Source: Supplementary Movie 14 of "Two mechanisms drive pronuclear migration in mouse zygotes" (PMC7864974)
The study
The authors inject mouse eggs with mRNAs for fluorescent markers, fertilize them in vitro, and film the living zygotes to ask how the male and female pronuclei, which enclose the paternal and maternal chromosomes, change position before the first division. They also perturb parts of the cytoskeleton in other experiments.

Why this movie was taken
It is a view of microtubules in a zygote with no drug or inhibitor mentioned. White is EMTB-mClover, the microtubule-binding domain of MAP7/Ensconsin, reporting microtubules; magenta is H2B-mCherry, reporting DNA. Single panel, Airyscan confocal; the matching figure uses projections of 5 (microtubules) or 11 (DNA) sections, 4 µm apart. The printed clock runs from -0.50 to 6.75 h, with 0 h set at pronuclear formation; 30 frames, about 15 min apart. Scale bar 10 µm. The male and female DNA and the second polar body are not labelled in the frames.

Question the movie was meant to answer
How are microtubules arranged in the zygote over the pronuclear stage, does this change with time, and where are they relative to the DNA?

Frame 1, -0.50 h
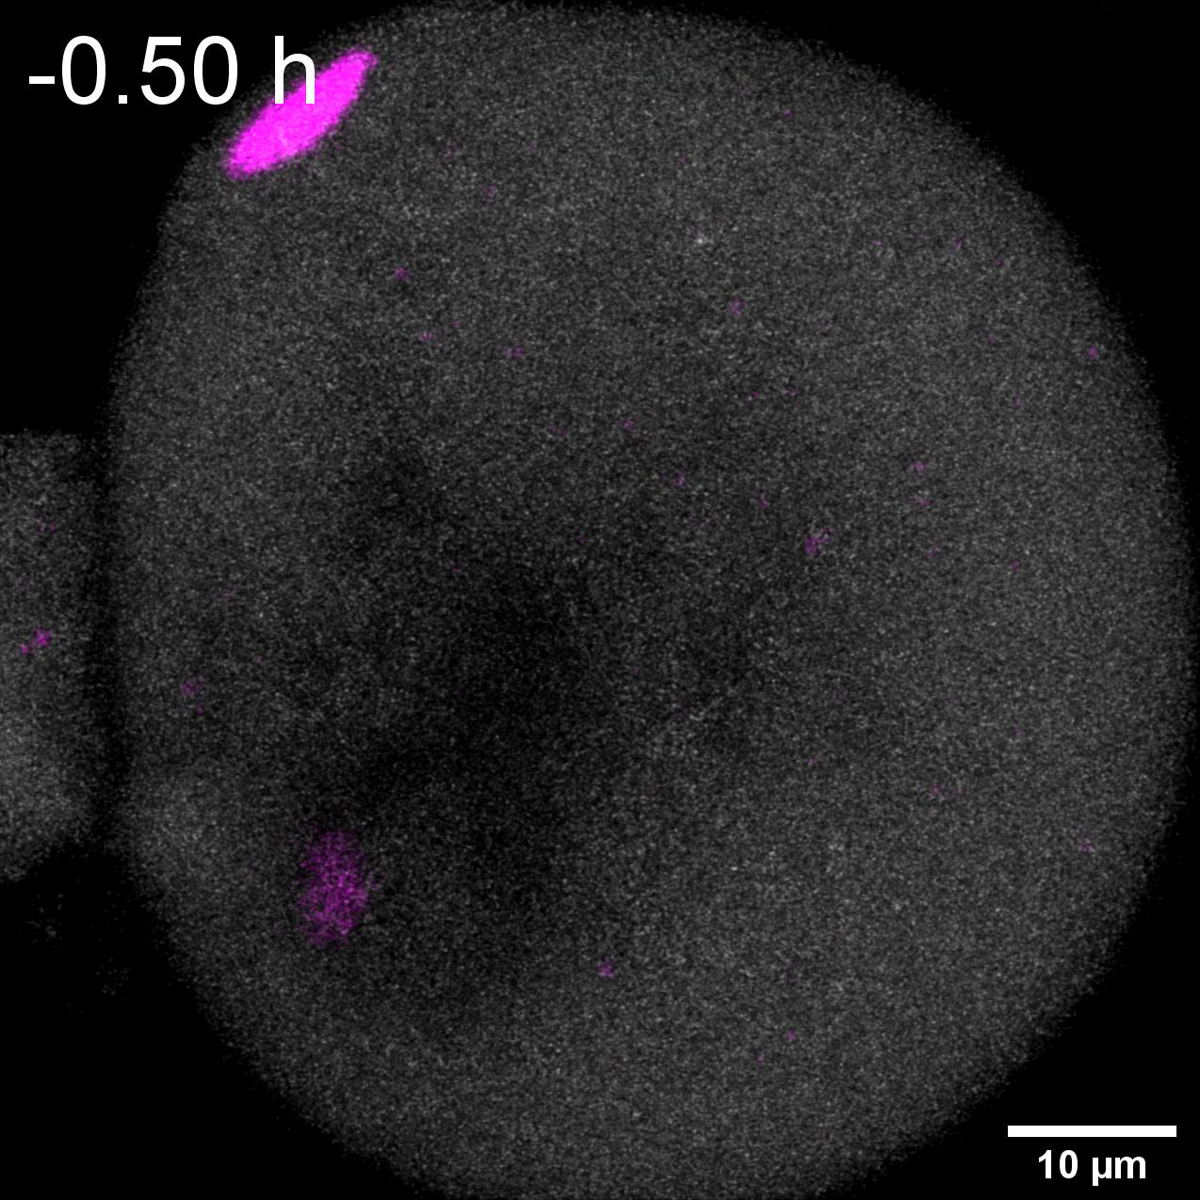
This is a newly fertilized mouse egg just before its pronuclei form. It has been released from metaphase II arrest, and each parental chromatin set will soon gain its own envelope; in mouse zygotes generally, the two pronuclei then move from the periphery toward the centre. Microtubules and actin are both candidates for organizing that movement. Mouse zygotes lack canonical centrosomes, since the sperm does not supply functional centrioles, so there is no obvious single origin for a radial aster. Without inhibitors, this movie asks what microtubule array the cell builds instead, and how it relates to the DNA.

At -0.50 h the zygote has no conspicuous array. EMTB is almost uniformly diffuse, suggesting that much of the probe is unbound or on microtubules too fine or sparse to resolve, and neither DNA mass carries a visible spindle or aster. The dimmer centre may reflect organelles or lipid excluding the probe, or light lost at depth.

H2B marks one compact, intense, elongated mass inside a low surface bulge and one fainter, grainier mass deeper in the cytoplasm. They are probably the two parental sets at different stages of decondensation. The bulge fits a fertilization cone holding the paternal set, and the fainter mass lies nearer a small adjoining cell, probably a polar body, which fits the maternal set. Parentage stays provisional.

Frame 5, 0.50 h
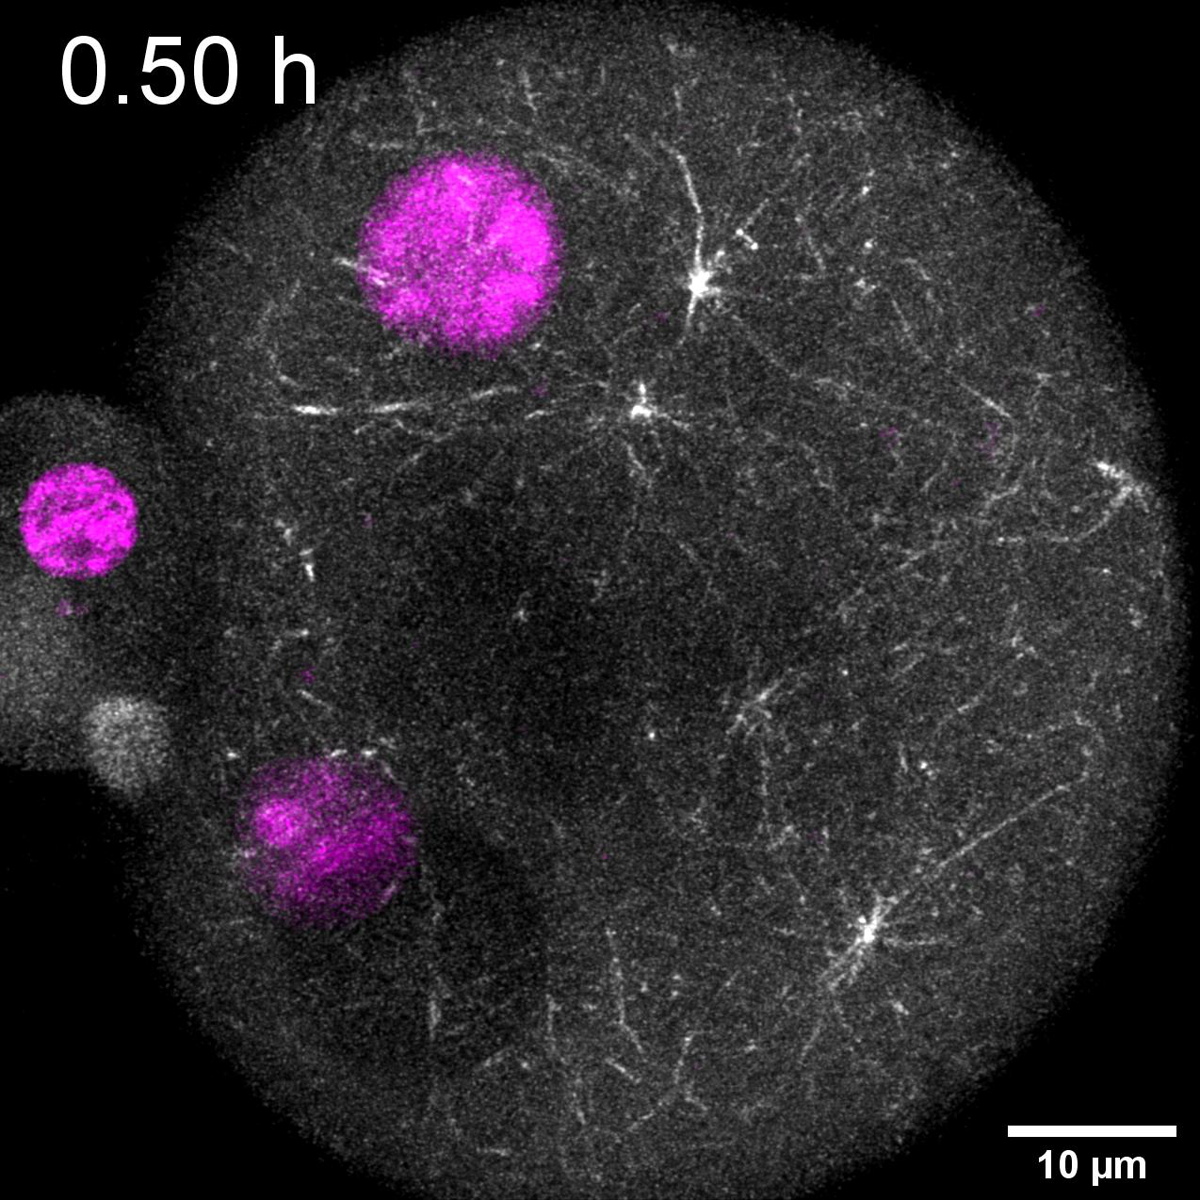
The zygote enters interphase and builds a sparse, multipolar microtubule array while its pronuclei form. Faint EMTB filaments appear at -0.25 h, the first clear aster at 0 h, and several scattered asters by 0.50 h. None is centred on a pronucleus, suggesting that cytoplasmic acentriolar organizing centres nucleate them, probably as falling CDK1 activity lets microtubules lengthen.

The cortical DNA rounds up within its surface bulge, probably the fertilization cone. Between 0 and 0.25 h it moves roughly 10 µm inward as the bulge flattens, then slows sharply. This timing fits cortical, actin-driven flattening, though microtubule pulling is not excluded by this zygote alone; a microtubule bundle already lies on its inward side.

Both DNA masses swell into round pronuclei, consistent with envelope assembly and nuclear import. The adjacent small cell now shows its own nucleus and is the likely second polar body. The pronucleus nearest it is therefore probably female, and the one from the bulge male. A round EMTB-poor region about 14 µm across, distinct by -0.25 h, borders the female; its size and smooth outline fit an oil droplet left by microinjection.

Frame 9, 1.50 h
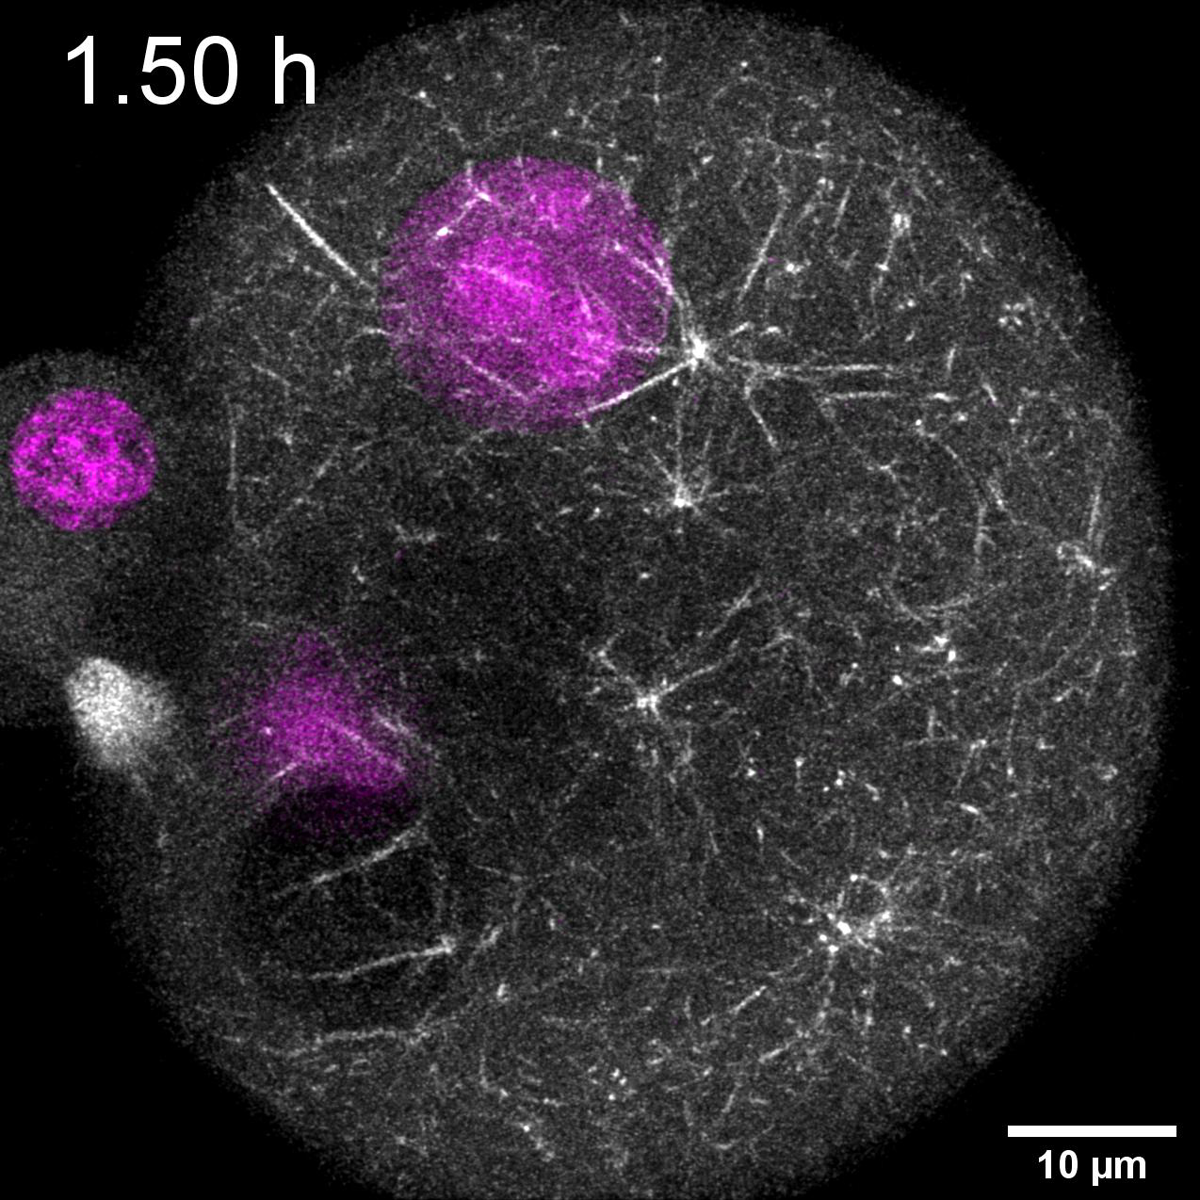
The zygote is now bringing its male pronucleus onto one of the scattered asters. The gap between them shrinks from about 8 to 3 µm by 1.0 h and then holds near 2 µm; from 1.25 h a thick bundle from this aster runs along the pronuclear surface. Pronuclear swelling, from about 12 to 17 µm across, closes nearly half of that gap. The rest is movement, plausibly dynein on the envelope pulling toward microtubule minus ends, which this movie cannot test. Filaments overlying the DNA probably lie on the envelope, superimposed by projection.

The array stays multipolar but becomes denser, with at least six asters, some interconnected, and one newly apparent at 1.0 h over the round EMTB-poor region beside the female pronucleus. The female has no aster at its surface within the imaged depth, only short bundles. The pronuclei close from about 36 to 29 µm apart in projection, although the polar body drifts the same way as the female, so slight cell rotation may contribute. H2B dims as chromatin disperses in the growing male; the female blurs, probably because it lies near the limit of the imaged depth.

Beside the polar body, a dense microtubule bundle, probably the meiotic midzone remnant, brightens strongly.

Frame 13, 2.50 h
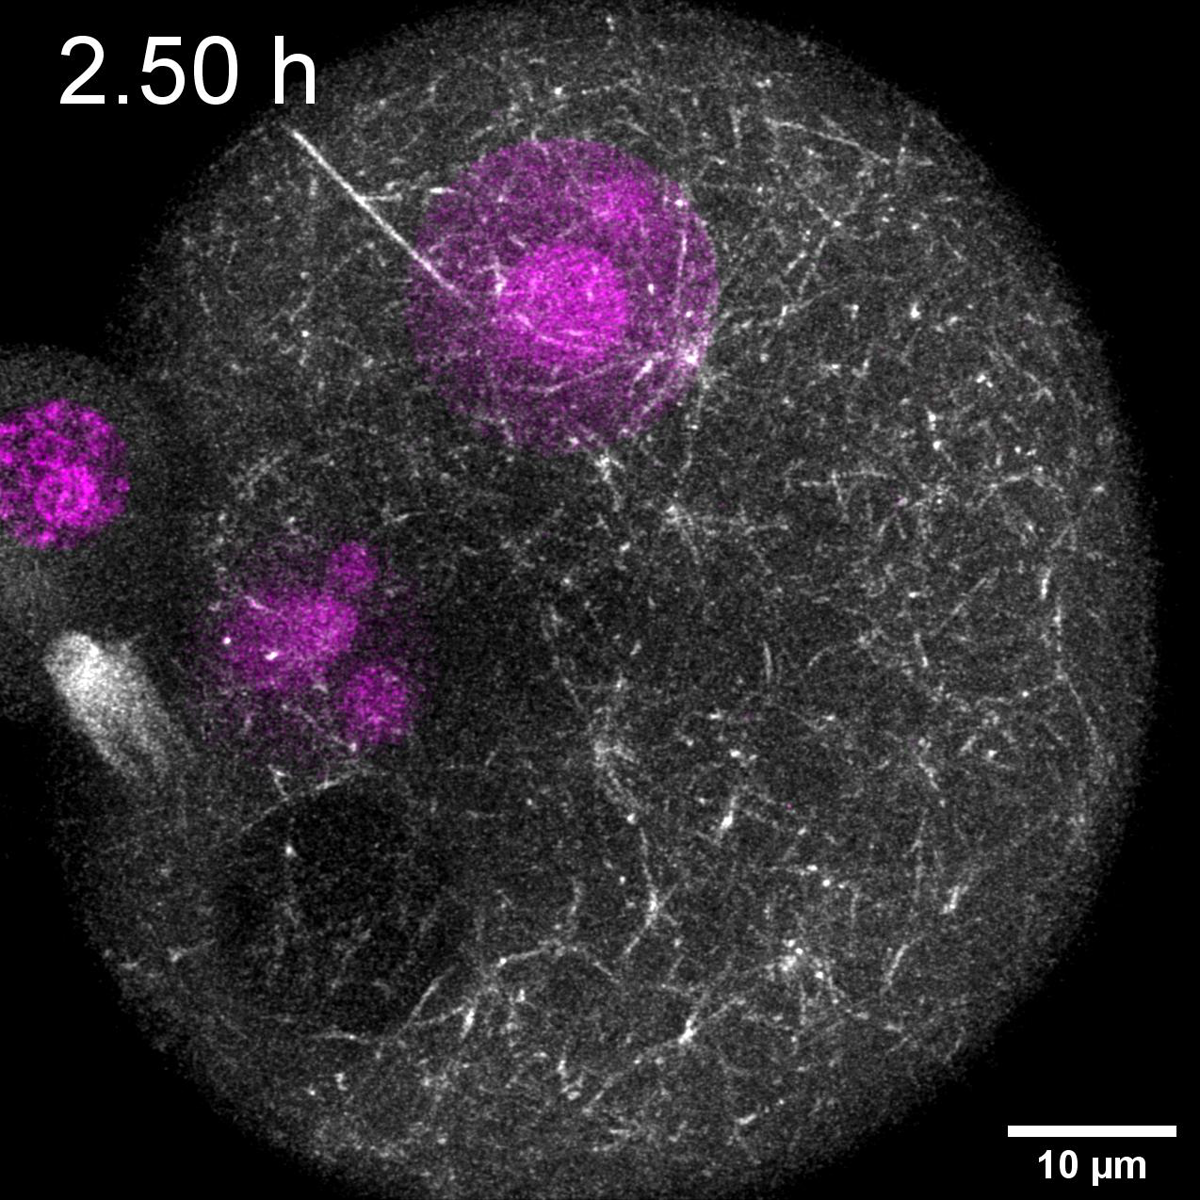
The zygote is dispersing its discrete asters into a finer, more evenly spread microtubule network. Asters deeper in the cytoplasm loosen first; the brightest, farthest from both pronuclei, stays star-shaped until 2.25 h and is diffuse by 2.50 h. Nucleation is probably becoming less focused, though asters could partly leave the imaged depth. The male pronucleus meets its aster at about 1.75 h, and the focus then stays at the pronuclear edge, its rays weakening by 2.50 h. A straight, stiff-looking bundle also recurs between the cortex at the former bulge and the male, brightest at 2.50 h; it forms no aster, and a piece of sperm tail is one possible source.

The female pronucleus moves about 4–5 µm toward the male without a visible aster of its own, and projected separation falls from about 29 to 26 µm, mostly by 1.75 h. The polar body does not share this motion, so rotation alone cannot explain it; the force remains untested.

In both pronuclei, H2B resolves into round bodies with sharper outlines than before, probably nucleolus precursor bodies retaining excess histone rather than dense DNA. The male's larger bodies apparently merge between 2.00 and 2.25 h, as nucleolus precursor bodies are known to do in mouse zygotes (PMC6101414).

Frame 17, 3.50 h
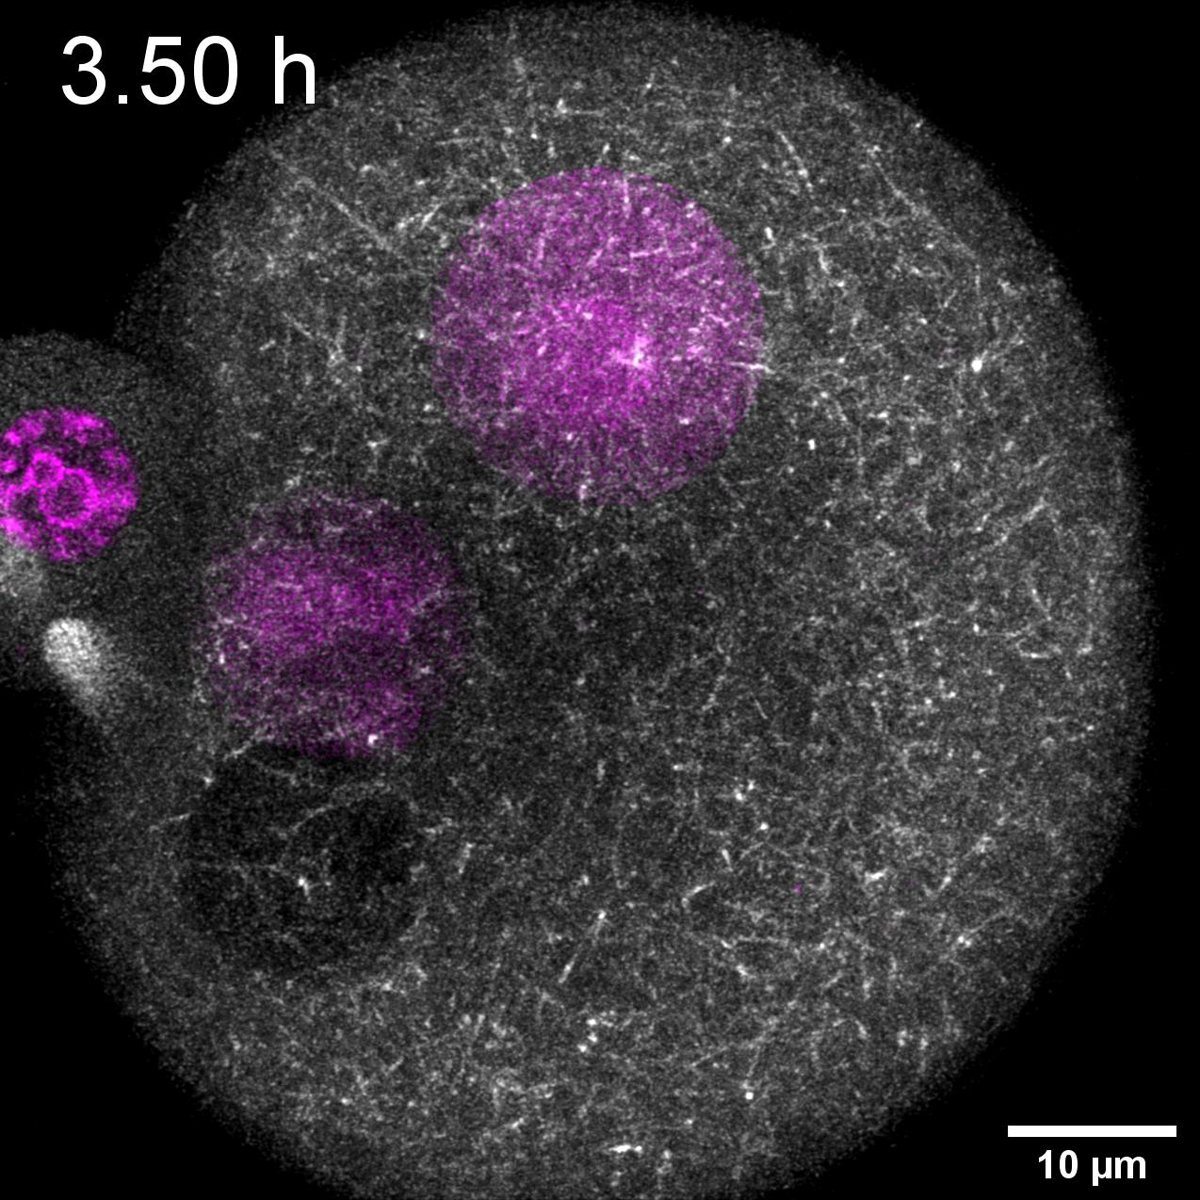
The zygote completes the shift from asters to a fine mesh of short microtubules, and its pronuclei keep converging within it. By 2.75 h the star-shaped arrays are gone from most of the cytoplasm, and the mesh becomes densest toward the cortex away from the pronuclei; the region between and beside the pronuclei stays sparse. One exception persists: a small focus overlaps the male pronucleus, which appears to have moved across it, probably at its surface.

Both pronuclei now move inward, the male by about 3 µm and the female by about 2 µm, while the polar-body nucleus shifts under 1 µm. Separation falls from about 26 to 23 µm and, with growth, the gap from about 10 to 5 µm. No shared aster is visible between them, so short-range transport or actin remain candidates.

The male's smaller H2B-rich body disappears between 3.00 and 3.25 h as the main one enlarges slightly, probably by fusion. From 3.25 h the bodies fade into the nucleoplasm, perhaps as stored histone redistributes. Beside the polar body, the dense microtubule bundle, probably the meiotic midzone remnant, looks smaller, though tilt or depth could contribute.

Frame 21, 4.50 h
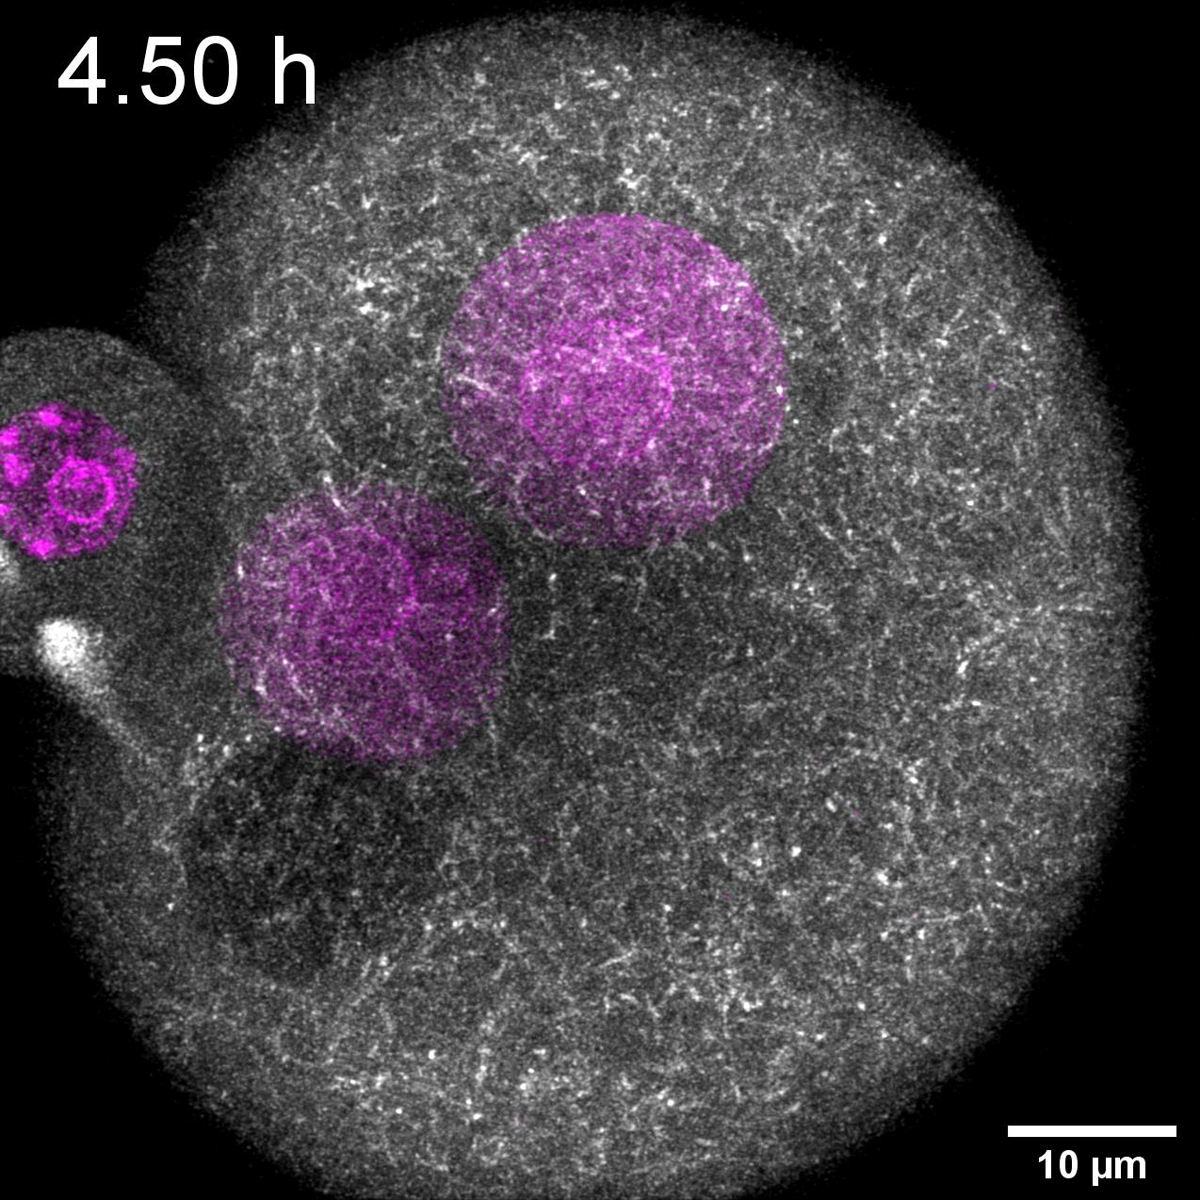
The zygote keeps drawing its pronuclei together through a fine microtubule mesh, now with no visible aster at either one. The last focus over the male pronucleus is gone by 3.75 h, and the remaining filaments are mostly short and variably oriented, sparsest between the pronuclei. Even so, the male moves inward by about 3 µm, slowing after 4.0 h, and the female by about 2 µm, while the polar-body nucleus stays put. Separation falls from about 23 to 21 µm and, with continued growth, the gap from about 5 to 2 µm. This favours forces that need no persistent aster, such as dynein on short microtubules or actin, but the microtubule projection probably spans less than the full cell depth, so an aster above or below is not excluded, and neither force is tested here.

EMTB signal rises by about a fifth across the cytoplasm, which probe accumulation alone could cause.

As the interiors of the nucleolus precursor bodies lose H2B contrast, thin H2B rims emerge around them, clearest from 4.25 h in both pronuclei. This supports their identity; the rims are probably perinucleolar heterochromatin, as known from other mouse zygotes (PMC7348780). Beside the polar body, the bundle now trails a thin tail into the zygote, so its smaller look at 3.50 h was at least partly tilt or depth.

